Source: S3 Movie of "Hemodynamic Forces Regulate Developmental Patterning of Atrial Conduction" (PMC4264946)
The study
The authors ask how electrical conduction through the atria is patterned during development. They use optical mapping of voltage at several stages, gene expression, and mechanical or blood-flow manipulation of chick embryos.

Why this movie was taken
It is part of the basic description of atrial conduction, the latest of three stages filmed (HH Stages 18, 24 and 29). It shows the superior surface (roof) of the atria of an unmanipulated HH Stage 29 chicken heart, isolated, stained with the voltage-sensitive dye Di-4-ANEPPS and kept at about 37.7 °C with cytochalasin-D in the solution. Single panel: a grey image of the heart with a green overlay. The data are the first derivative of the voltage signal (dV/dT); green should mark tissue that is rapidly depolarising at that moment. The label in the frames reads "dF". Images were acquired every 0.3 ms; the printed clock runs from 0.00 to 13.20 ms. No scale bar; the orientation and the structures in view are not labelled.

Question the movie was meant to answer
Where does the electrical signal appear, and how does it spread across the atrial surface at this stage?

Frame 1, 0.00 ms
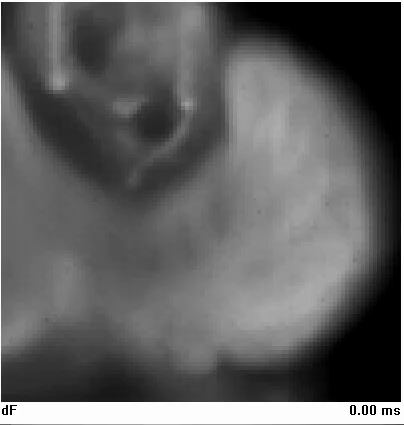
The atria of this HH29 (about day 6) chick heart are at electrical rest, or at least no muscle in view is depolarising fast enough to register: the dV/dT overlay is absent everywhere. Because the derivative marks only the upstroke, it cannot separate resting muscle from muscle on a plateau, but a pause just before the next beat is the likelier reading.

The large rounded lobe is probably one atrial chamber, joined across the roof to the other, which is only partly in view. The wedge with dark openings between them is probably the outflow tract and great vessels.

In chick hearts at this age, pacemaker cells in the sinus venosus, on the right, normally start each beat. Current passes through gap junctions, bringing neighbouring myocytes to threshold; their inward sodium current then drives a rapid upstroke that excites the next cells. Conduction speed depends on coupling, excitability and fibre arrangement, so the wavefront will show whether the roof conducts evenly or through preferred routes.

Di-4-ANEPPS in the myocyte membranes reports voltage, and cytochalasin-D disrupts actin to suppress contraction, so the signal should reflect voltage rather than movement. The site of first activation, which may lie outside this view, is still unknown.

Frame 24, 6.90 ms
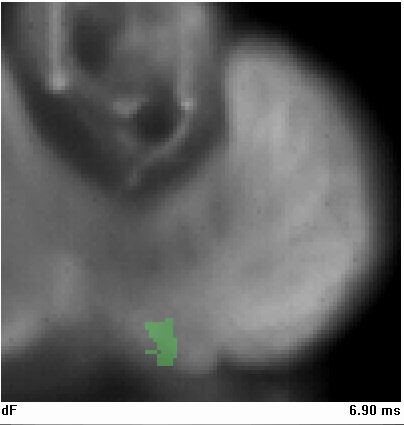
The next beat has reached the atrial roof: after at least 6.3 ms of electrical silence, a few myocytes fire at 6.60 ms at the margin opposite the outflow tract, just medial to the base of the large lobe. By 6.90 ms they have grown into one small patch. It extends medially, toward the outflow tract and a little dorsally, while its lateral edge has not moved. The rest of the roof is not yet activating, so excitation enters view from a single focus. This supports the earlier reading that the silence was a pause between beats.

If the outflow tract marks the ventral side, this margin is dorsal and the large lobe is probably the right atrium. The patch would then lie near the sinus venosus inlet; in chickens the pacemaker has been placed at the base of the right leaflet of the sinuatrial valve (PMC6590421). It need not be the pacemaker itself. Pacemaker cells typically depolarise slowly, largely on calcium current, and may stay below the derivative threshold. The patch could therefore be the first fast-firing atrial muscle they drive, or a wave surfacing from deeper tissue.

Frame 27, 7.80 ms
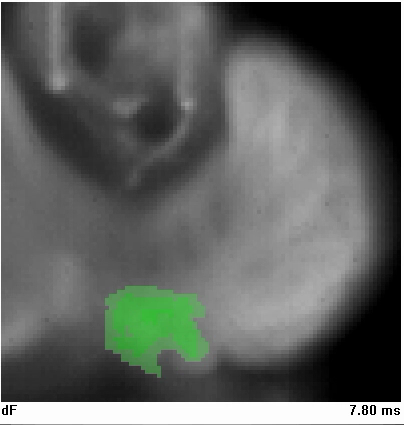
The atrial roof is now conducting the beat away from its entry point: over 0.9 ms the small focus becomes a broad patch, as firing myocytes probably pass current through gap junctions and bring their neighbours to threshold. The front advances toward the outflow tract, medially toward the other atrium and laterally to the base of the large lobe, with a modest lead on the medial side. No narrow preferred route has appeared, so local spread is roughly radial.

Myocytes behind the front depolarise fastest, whereas the rim shows a weaker derivative, as expected where upstrokes are just beginning, although optical blur would also soften the edge. A notch has opened at the dorsal margin, within the first-activated patch: this muscle has probably finished its upstroke and moved onto its plateau, rather than recovered. Outward spread from the focus fits arrival from the sinus venosus region, but does not distinguish the pacemaker itself from breakthrough of a deeper wave.

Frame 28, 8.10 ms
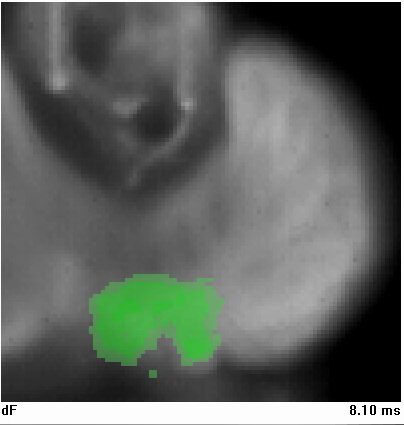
The excitation wave is turning from a filled patch into an arch, with muscle completing its upstroke behind while new muscle fires ahead. In 0.3 ms the front gains similar ground medially and laterally, and slightly less toward the outflow tract, so the earlier medial lead is not growing. The outline stays smooth, giving no sign yet of a fast tract.

The silent notch at the dorsal margin has widened and deepened into the patch about as far as the front advanced. This supports the reading that the first-fired myocytes have ended their rapid sodium-driven upstroke and are held depolarised, probably by calcium current. The firing band between notch and front keeps nearly the same depth; at this pace each spot takes roughly 1.5 ms to depolarise, partly reflecting optical averaging over many cells.

The lateral limb, nearing the base of the large lobe, contains some of the steepest upstrokes, but most of the lobe and the other atrium have yet to fire.

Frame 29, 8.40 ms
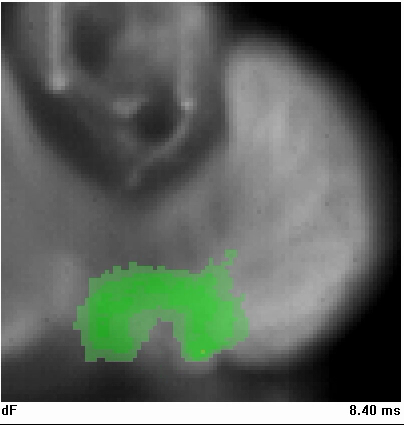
The excitation wave is entering the base of the large lobe and no longer spreads evenly. In 0.3 ms the front gains most ground laterally, about two-thirds as much medially and least toward the outflow tract, which weakens the earlier "roughly radial" description. A ragged projection also leads obliquely along the junction of roof and lobe. It could be an early sign of faster conduction through better-coupled or aligned lobe muscle. Alternatively, the brighter lobe may simply give a larger optical signal that crosses threshold sooner, and one frame cannot decide between these.

Behind the front, the silent notch deepens toward the outflow tract but barely widens at its mouth, and the muscle lining it now shows a weaker derivative, as expected for myocytes finishing their upstroke. The crown of the arch has thinned slightly while both limbs broadened, so new muscle is being recruited sideways faster than older muscle drops out. Upstrokes remain steepest near the dorsal end of the lateral limb.

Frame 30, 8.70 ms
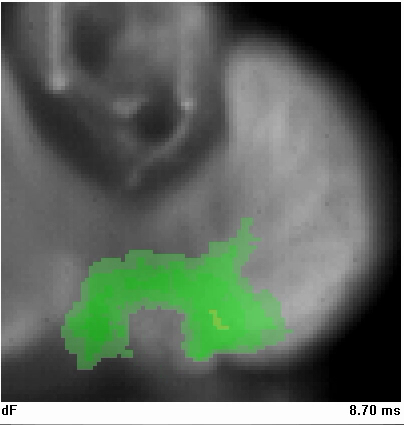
The beat is now travelling clearly faster into the large lobe than across the roof. In 0.3 ms the lateral front gains about three times as much ground as the medial front or the crown facing the outflow tract. The lateral firing band has widened by about half while the medial band stays similar, as expected if upstroke duration is similar but speed is higher.

The oblique projection along the roof–lobe junction has lengthened and broadened, so it was not flicker. A second tongue runs along the dorsal side of the lobe, with unfired muscle between them. Two leading paths suggest uneven conduction, perhaps through better-aligned or better-coupled muscle bundles. Brighter lobe muscle could still cross threshold earlier, and a deeper wave could be surfacing.

The steepest upstrokes have moved with the wave into the lobe's base, perhaps reflecting stronger sodium current or simply more signal. The weakly firing muscle around the notch has now fallen silent, squaring off its inner end and supporting completed upstrokes there.

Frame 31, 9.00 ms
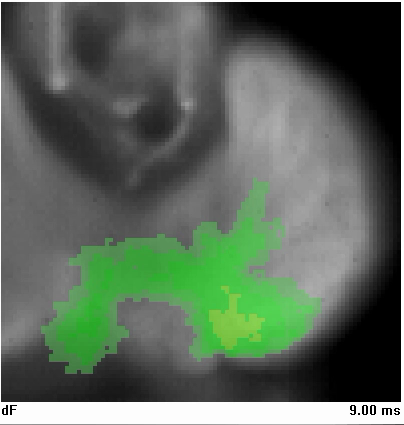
The beat is now running through the large lobe along two branches, and the oblique one leads. In 0.3 ms its tip gains about twice as much ground as the medial front and nearly three times the crown's. The dorsal branch is almost as fast, while the unfired muscle in the crotch between them barely yields. That muscle looks at least as bright as the tissue under the oblique branch, which weakens the idea that signal brightness alone creates these leads. Better-coupled or aligned bundles, perhaps early pectinate muscle, fit better, although a deeper wave surfacing remains possible.

The steepest upstrokes have spread through the dorsal base of the lobe, just behind the front. Many myocytes there are probably firing nearly together, but larger optical signal could contribute.

Across the roof, the medial front still advances toward the other atrium. The silent notch widens and follows the crown, consistent with upstrokes ending in firing order.

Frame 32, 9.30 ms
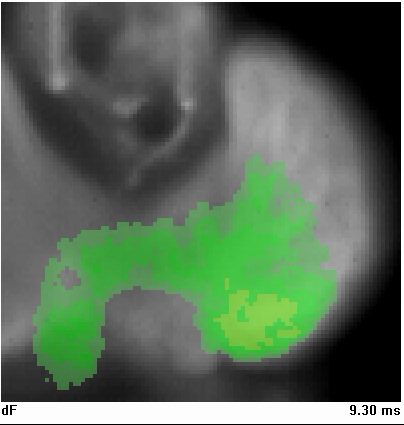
The two branches in the large lobe have merged into one broad front: muscle in the crotch, which barely yielded in the last interval, has now mostly fired. Along its midline the front gains roughly 150% more ground than the oblique tip, and the dorsal tip gains less still. Current arriving from both flanking branches probably brought these myocytes to threshold almost together. Their weaker derivative fits upstrokes just beginning. Fast bundles feeding the wall between them would produce this sequence, but so would a deeper wave breaking through, so the branches are best read as brief leads rather than insulated tracts.

The steepest upstrokes expand laterally through the dorsal base of the lobe.

On the roof, the front engulfs a small silent island near the medial shoulder. It lay ahead of the wave before, so it is late-firing or below threshold, not finished. The medial limb keeps about the same overall width, because the notch widens toward it about as fast as its front advances. Conduction toward the other atrium is therefore steady over this interval, with new muscle recruited at the rate older muscle finishes.

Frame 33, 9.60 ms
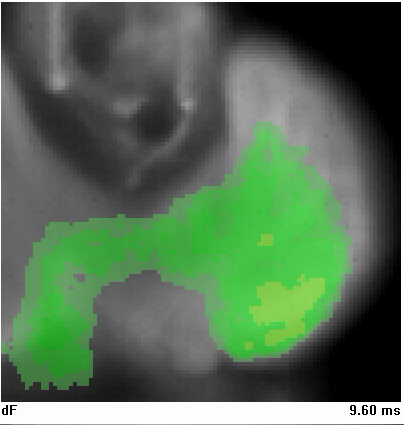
The wave now fills most of the base of the large lobe and is still sweeping toward its free end. The oblique tip gains most, about half as much again as the medial front, while the dorsal branch slows near the visible edge of the lobe, probably because it is running out of unfired muscle or curving from view. The steepest upstrokes shift laterally behind the front, so rapid sodium-driven firing travels with the wave rather than marking a fixed patch.

Across the roof, the front now advances further medially than the notch widens, so the medial limb broadens and more muscle heading for the other atrium is firing at once. The crown barely advances where it nears the outflow tract and thins as its first-fired muscle finishes, probably because little atrial wall remains ahead.

The silent island shrinks to specks, but its surroundings fire weakly and some myocytes drop back below threshold. Muscle near threshold now seems likelier than a real conduction barrier. Its resting fluorescence is no dimmer than its surroundings, so weak staining is an unlikely cause; thin muscle, or non-firing tissue overlapping it, would fit better.

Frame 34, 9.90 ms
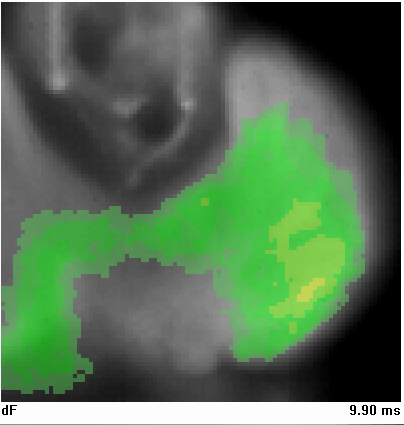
The beat is separating into two waves, one heading for the other atrium and one for the free end of the large lobe. The crown facing the outflow tract hardly advances and is narrowing from behind, with a weak derivative at its thinnest point, so most roof muscle there has finished its upstroke.

The medial front has reached the limit of view at its dorsal end, engulfing the few myocytes that fired slightly ahead at 9.60 ms. That lead could mark a quicker dorsal route to the other atrium, or simply brighter muscle crossing threshold sooner. The silent island has largely filled in and now meets the notch, further weakening the case for a barrier.

In the lobe, the oblique front still leads, while muscle at the dorsal base falls silent. The steepest upstrokes spread laterally and reach a higher level. This muscle is also brighter at rest than the rest of the firing lobe, so a larger optical signal is the simplest explanation. Stronger sodium current is possible, and so is a lighter electrical load near an edge, where myocytes have fewer resting neighbours to charge.

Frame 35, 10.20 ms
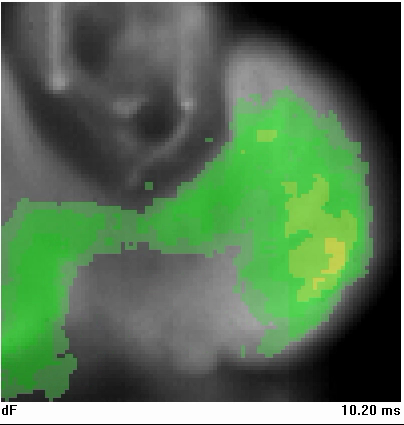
The beat is sweeping out of the roof into both chambers, though weakly firing muscle still bridges the two waves. The medial front now reaches the view's limit along most of its length, gaining about as much ground as the oblique tip, so conduction toward the other atrium is no longer clearly slower. Its dorsal lead was brief, which argues against a distinct fast dorsal tract.

In the large lobe, the lateral shoulder fires well ahead of its former position and catches up with the oblique tip. Only the part beside the outflow tract and a thin outer rim remain unfired.

Myocytes at the dorsal base finish their upstrokes, and the silent region advances about twice as far there as medially, repeating the front's earlier asymmetry. A larger optical signal should delay that loss, so truly faster lobe conduction is more plausible. The steepest upstrokes shift toward the lateral margin and free end, with a new small patch behind the oblique tip, again travelling with the wave.

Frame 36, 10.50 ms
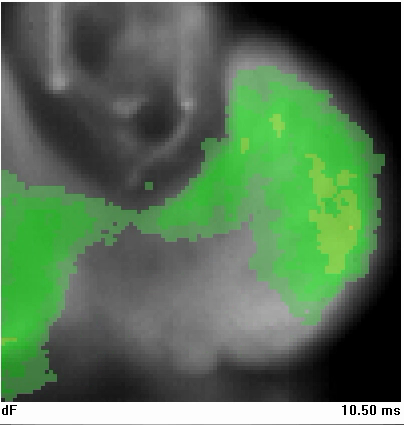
The beat is finishing in the large lobe while still spreading into the other atrium. The lobe's front gains most beside the outflow tract, recruiting most of the free end left unfired at 10.20 ms. The lateral front creeps through the rim, where little wall remains in view.

The two waves are now joined only by a thin, weakly firing neck near the outflow tract, since muscle behind it has completed its upstroke. Completion again moves faster through the lobe's dorsal side than along most of the medial limb, repeating the order of firing.

The steepest upstrokes shift laterally, but the top level shrinks to a speck. If lack of resting neighbours alone steepened upstrokes, they should strengthen here, so that idea weakens, although less signal from the curving rim could hide it.

In the other atrium, the front sweeps ventrally along the view's limit, so conduction continues there as the lobe nears the end of its recruitment. A tiny spot of steep firing appears dorsally at that limit, too small to show that firing is strengthening.

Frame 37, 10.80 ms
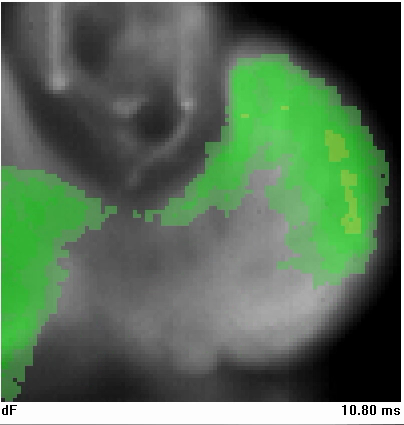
The beat has now split into two separate waves. The firing neck near the outflow tract has broken up, leaving a few active specks, because the roof muscle there has finished its upstroke. This is completion rather than conduction block, since both chambers were already firing.

In the large lobe, the front takes most of the last free end, while the lateral rim gains little. Completion now drives a silent wedge into the lobe's interior, where firing was already weak, and strips the dorsal side. Muscle along the margin facing the outflow tract still fires, probably because the wave reached that edge late. The steepest upstrokes shrink and shift toward the rim and free end, and the top level is gone, as expected when few resting myocytes remain in view.

In the other atrium, the front creeps ventrally while firing ends fastest dorsally. The tiny steep spot there has vanished, so it was flicker or a wave moving out of view.

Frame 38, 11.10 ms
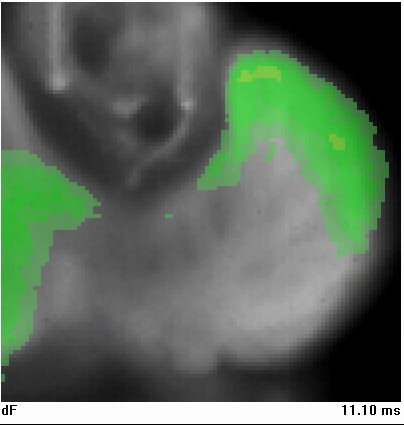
The large lobe has almost no resting muscle left in view, so this interval is mainly about upstrokes ending. Its front gains only a sliver at the free end, while the silent region pushes up the interior and strips the dorsal end of the lateral band. The limb facing the outflow tract shortens fastest, probably because that muscle fired nearly together. Firing now persists as a hood along the margins and free end, so the wave dies out there last; curved walls, which blend signal from several depths, could prolong it.

The steepest upstrokes nearly vanish laterally and reappear at the free end. That does not revive the idea that myocytes with few resting neighbours depolarise faster: steep firing has travelled with the wave, and the muscle showing it is still brighter at rest than the rest of the firing lobe.

In the other atrium, the front advances ventrally further than the lobe's front does, while firing ends dorsally and medially. Conduction therefore continues there, without steepening.

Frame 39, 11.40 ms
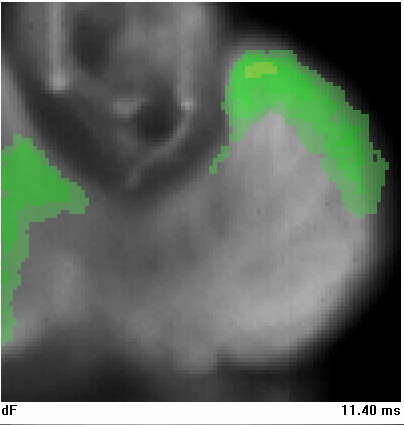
The large lobe is now finishing its upstroke from base to free end, with almost no resting muscle left in view to recruit. Its outer front barely moves, while the silent interior wedge climbs toward the free end and the dorsal end of the lateral band retreats even further. The limb facing the outflow tract is down to a thin, weakly firing strip. Myocytes behind this edge are probably on their plateau, since completion still follows roughly the order of firing.

The steepest upstrokes vanish laterally and persist only as a smaller patch nearer the tip, fitting steep firing that travels with the wave. They do not strengthen at the end, so the reduced-load idea gains little.

In the other atrium, the front still moves ventrally, and muscle there that was just beginning to fire now depolarises more strongly. Its dorsal and medial muscle falls silent. The dorsal trailing edge retreats nearly as far as the lobe's lateral band, and the medial edge less than half as far. The two chambers remain out of step because this one is still recruiting new muscle.

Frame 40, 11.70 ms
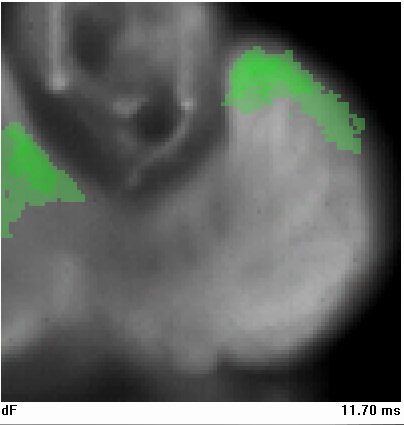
Both chambers are now completing their upstrokes, with the last firing in the large lobe confined to its free end and outer margin. The lateral band's dorsal end retreats several times further than the interior wedge climbs, and what remains of that band fires only weakly, so its myocytes are probably finishing almost together. The strip facing the outflow tract is silent. The tip recruits barely a row of new muscle and its steepest level has vanished, which further weakens the idea that reduced load sharpens the last upstrokes.

In the other atrium, the front still creeps ventrally, but stronger firing shrinks to a strip along the margin facing the outflow tract. Its dorsal trailing edge now retreats well over half as far again as the lobe's. Only a narrow strip remained there at the view's limit, however, so a wave leaving sideways would exaggerate this speed.

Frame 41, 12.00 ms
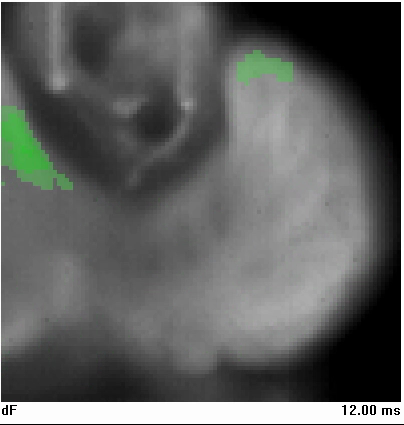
The large lobe has almost completed its upstroke, about 5 ms after the first patch appeared on the roof. The whole lateral band has fallen silent in 0.3 ms, leaving a small, weakly firing cap at the free end. No new muscle is recruited, and even the outermost rows drop out. A travelling band normally loses muscle behind while gaining it ahead; here nothing remains ahead in view, so the band collapses. The tip's myocytes probably fired nearly together and are settling onto their plateau, although a fixed derivative threshold would make the ending look more abrupt.

The other atrium is still conducting. Its front gains clear ground ventrally along the margin facing the outflow tract, and its strongest firing moves with it to the view's limit. The strip I described as shrinking at 11.70 ms is therefore better read as a travelling wave than a fading one. Its dorsal trailing edge retreats much further than the front advances, so visible firing narrows, and the remaining wave is probably leaving view toward that chamber's free end.

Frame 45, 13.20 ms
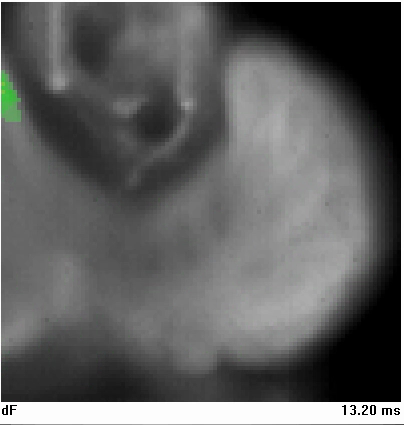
The large lobe has finished its upstroke: its last cap falls silent within 0.3 ms, while the other atrium is still firing at least 0.9 ms later. That wave travels ventrally along the margin facing the outflow tract, shrinking as it reaches the limit of view. Its trailing edge retreats at a steady pace, almost twice as far overall as the visible front advances. The front's late slowing therefore probably reflects the atrial margin curving out of view, not failing conduction.

A speck at that limit reaches the steeper level at 13.20 ms, too small to show that upstrokes there are steepening.

Nothing behind the wave refires, as expected while sodium channels remain inactivated. The roof thus carried one beat from a dorsal focus into both chambers, with the large lobe completing first. Where the other atrium activates last remains unseen.

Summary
The atrial roof relays each beat from cell to cell. Firing myocytes probably pass current through gap junctions, bringing neighbours to threshold for a rapid, largely sodium-driven upstroke. The dV/dT signal marks only that upstroke, about 1.5 ms long at most places, so the travelling band has unfired muscle ahead and muscle that has completed its upstroke, probably on its plateau, behind.

The roof was silent until 6.60 ms, when a few myocytes fired at one dorsal spot, opposite the presumed outflow tract. The patch spread smoothly by 7.80 ms and became an arch as its first-fired muscle finished. From 8.40 ms the wave entered the large lobe, probably the right atrium, and advanced faster there than across the roof. Two leading branches merged by 9.30 ms. By 9.90 ms muscle was firing at the view's limit in the other atrium. The waves separated by 10.80 ms; the lobe finished its upstroke shortly after 12.00 ms. The other atrium was still firing at the view's limit until 14.10 ms, and nothing refired by the last frame at 20.10 ms.

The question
The signal appears at one dorsal focus near the base of the large lobe, spreads outward across the roof with an early medial lead, then divides into waves toward both atria. Spread soon becomes more uneven, with faster, briefly branching conduction into the lobe.

The movie answers this partly. Frames at 6.60–8.10 ms show entry and early spread, 8.40–9.30 ms the preferred routes, and 9.90–14.10 ms separation and unequal completion. The focus fits the chicken pacemaker's known place, the base of the right sinuatrial leaflet (PMC6590421), but the movie cannot show whether it is the pacemaker or a deeper wave breaking through. The far part of the other atrium is out of view, chamber identities are inferred, and one beat without a scale bar gives neither absolute speeds nor repeatability.

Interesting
1. Two branches lead into the lobe (8.40–9.00 ms), then the muscle between them fires. The oblique branch leads although its muscle is dimmer at rest than the muscle it outruns, so brightness alone does not explain it. Early pectinate or other well-coupled bundles may carry the beat and feed the wall between; in adult birds pectinate muscles converge on an arch across the atrial roof (PMC6590421). Confidence is moderate for uneven conduction, low for its cause. Test by pacing from several sites, then mapping fibre direction and connexins in the same heart.

2. The steepest upstrokes travel through the lobe but scarcely appear on the roof. They follow resting brightness closely: about three quarters of the brightest muscle reaches that level and almost none of the dim roof does. A larger optical signal, from more dye or thicker muscle, is therefore the simplest cause. Roof muscle of similar brightness still reaches it less often, so stronger sodium current in the lobe is not excluded. Confidence in a real difference is low. Test with microelectrode upstroke measurements, sodium-channel staining and amplitude-normalised maps.

3. The lobe completes while the other atrium is still firing. Muscle about equally far from the focus, measured along the visible surface, fires about 1.8 ms later in the other atrium than at the lobe's tip. A longer visible path is therefore not the cause; slower conduction or a route hidden by curvature could be. No conduction block is evident. In the paper's earlier-stage movies, too, one side finishes well before the other. Confidence is high for the mismatch in view, low for its cause. Test by imaging both whole atria over many beats with a scale, then cutting candidate roof routes.

